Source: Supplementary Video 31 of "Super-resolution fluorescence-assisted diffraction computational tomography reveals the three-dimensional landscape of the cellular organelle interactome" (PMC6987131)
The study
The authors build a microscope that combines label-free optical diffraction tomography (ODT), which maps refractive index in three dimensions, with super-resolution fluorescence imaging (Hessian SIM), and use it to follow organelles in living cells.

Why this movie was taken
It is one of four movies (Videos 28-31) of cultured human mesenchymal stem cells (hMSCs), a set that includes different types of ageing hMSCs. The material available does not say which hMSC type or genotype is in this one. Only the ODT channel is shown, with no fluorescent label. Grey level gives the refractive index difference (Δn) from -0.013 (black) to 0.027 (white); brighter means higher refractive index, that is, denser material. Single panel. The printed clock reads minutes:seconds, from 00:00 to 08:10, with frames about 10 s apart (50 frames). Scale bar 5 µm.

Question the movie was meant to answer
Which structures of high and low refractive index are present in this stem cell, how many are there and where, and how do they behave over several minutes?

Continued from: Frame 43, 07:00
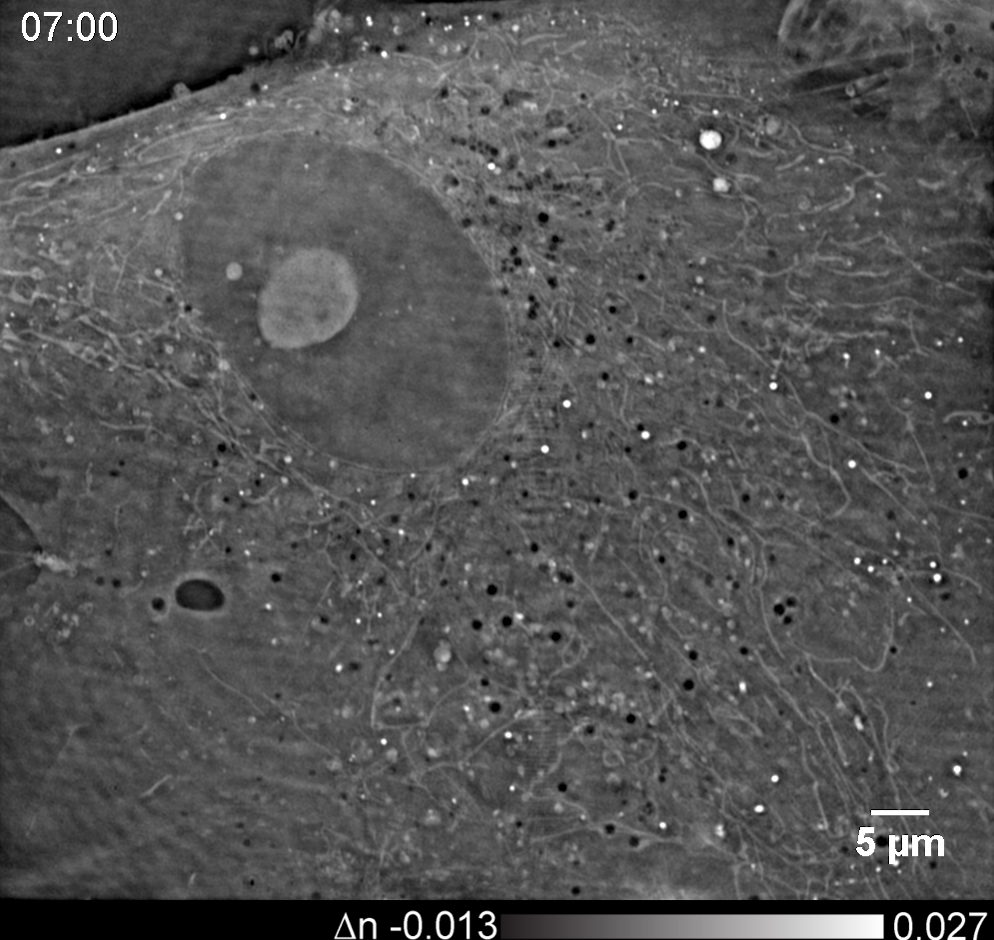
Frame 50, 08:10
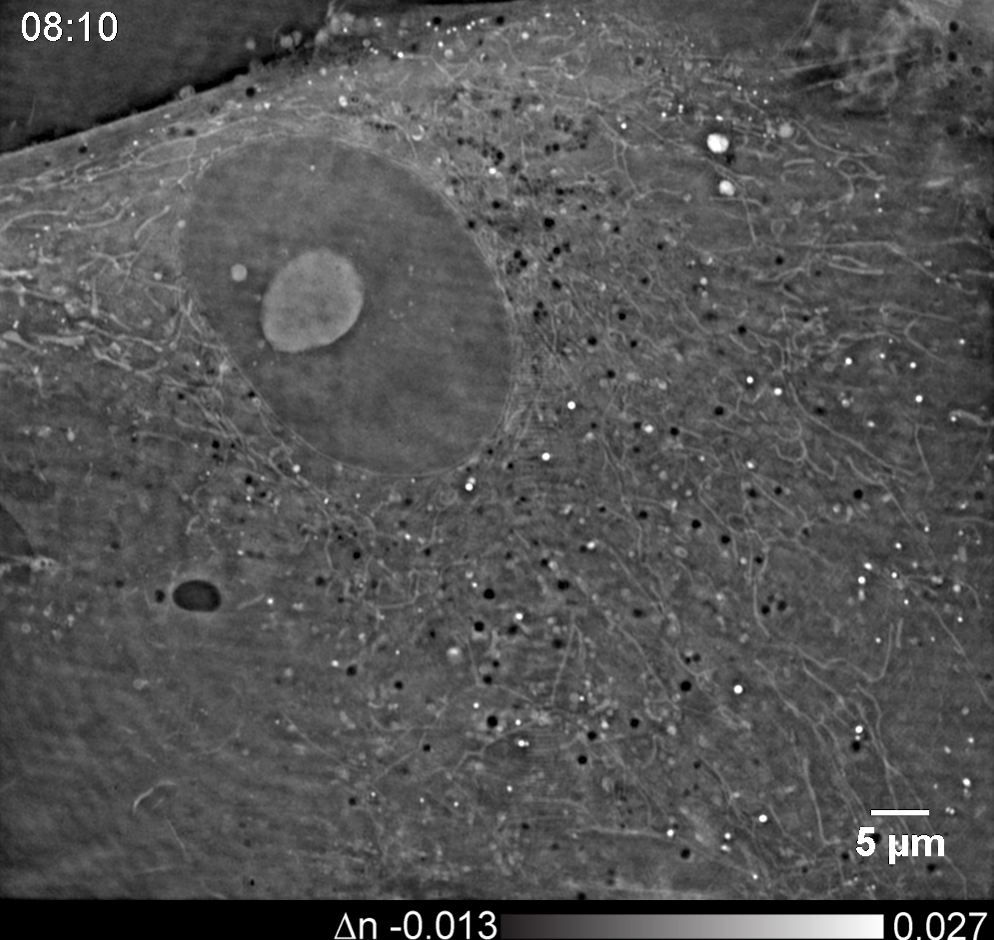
The cell carries vacuoles toward one another without merging them. Far below the nucleus, one vacuole advances about 3 µm toward a neighbour, cutting their separation from about 5.6 to 2.2 µm. It starts, stalls, then covers most of the remaining distance from 07:40 onward, probably through intermittent motor transport.

Toward the periphery, another vacuole shows a faint partner at its edge at 07:30; from 07:50 two smaller bodies occupy its place and persist, so fission is plausible, as is an overlapping pair separating. The nearby three-vacuole cluster rotates and fades but stays separate. Just below the nucleus, a second dense granule sits beside an existing one from 08:00; one was there until 06:30, so the same granule has probably returned into the section.

At the far margin, the curved folds break into a criss-cross of bright strands lying over the fibres, and the original row of straight fibres is not restored. Membrane and actin there are probably still remodelling.

The largest vacuole keeps its size and companion, while the vacuole opposite is no longer visible. The single vacuoles that replaced touching pairs below the nucleus are still single, as fusion would leave them. No collapse is convincing, and one optical section cannot settle the disappearances.

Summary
This spread interphase stem cell keeps a fluid-filled vacuole population in constant but mostly local motion among mitochondria and dense granules. Vacuoles that can be followed typically move about 0.5 µm in 70 seconds. They crowd one flank of the nucleus and grow sparser outward, an arrangement that persists from 00:00 to 08:10. Mitochondria bend throughout, often in parallel arrays that probably follow microtubules. Some transport is stop-and-go: one vacuole shifts about 2 µm by 02:20, and another advances about 3 µm by 08:10. One vacuole-granule pair clearly separates by 03:00, while another stays close throughout; its apparent loss at 04:40 was only a blur. Two touching vacuole pairs are replaced by larger single vacuoles, at 00:40 and 04:00, and these stay single to the end, so fusion is likely but not proven. Most other neighbours stay separate, including a peripheral trio seen from 06:20. Possible divisions at 05:20 and 07:50 could be overlapping bodies separating. The largest vacuole lengthens from about 3.5 to 4.3 µm and narrows, without collapse. The nucleus drifts about 2.5 µm over the whole movie.

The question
The movie answers this partly. High-index structures are one large nucleolus and a small companion, thread-like mitochondria, roughly a hundred or more small dense granules, and two larger dense bodies beyond the vacuole-rich flank (00:00 to 08:10). Low-index structures are about 140 to 170 round vacuoles countable in the section at any time, mostly 0.5 to 1 µm wide, plus one giant. They concentrate beside the nucleus, with others scattered below it and outward, and their number shows no lasting trend. Their motion, grouping and separation are clear (02:20, 03:00, 07:00, 08:10). The total in three dimensions, and any fusion, fission or collapse, are not settled, because vacuoles fade and return in one optical section (02:40 to 03:10, 05:50 to 07:00). Pairs becoming one outnumber ones becoming two only modestly in the same automated search (11 against 5). The three companion stem cells also contain such vacuoles, with few in one and more in another, but genotype is not given, so any link to ageing stays open, as does granule identity.

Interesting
First, cytoplasm closes a notch at the flank nearest the largest vacuole. Its edge advances roughly 5 to 6 µm between 00:00 and 08:10, across a gap initially crossed by straight fibres. The cell, or an overlapping neighbour, may be spreading along retraction fibres. The closure is clear; its owner is uncertain. Membrane and actin labels with Arp2/3 or myosin inhibition would test it.

Second, the largest vacuole moves about 3 µm toward that notch and elongates, while the nucleus drifts about 2.5 µm the other way and the two large dense bodies nearly 4 µm, so stage drift alone cannot explain all three. Cytoplasmic flow or stretching is possible, with moderate confidence. Tracking all organelles in 3D, with and without blebbistatin or nocodazole, would separate flow from motor transport.

Third, curved membrane folds appear at the far margin by 03:30, spread over its straight fibres by 07:00 and end as a criss-cross of strands. Ruffles form macropinosomes in other cells [PMC8355319], so some vacuoles could be swallowed fluid, but none is seen forming here. A fluid-phase dye would test it.

Fourth, the nucleolus shows small low-index pits and an uneven outline at 00:00 to 03:30, but is smoother by 05:50 and 08:10. Internal cavities may be rearranging, but a focal shift is at least as likely. Full index volumes with fibrillarin and nucleophosmin labels would decide.

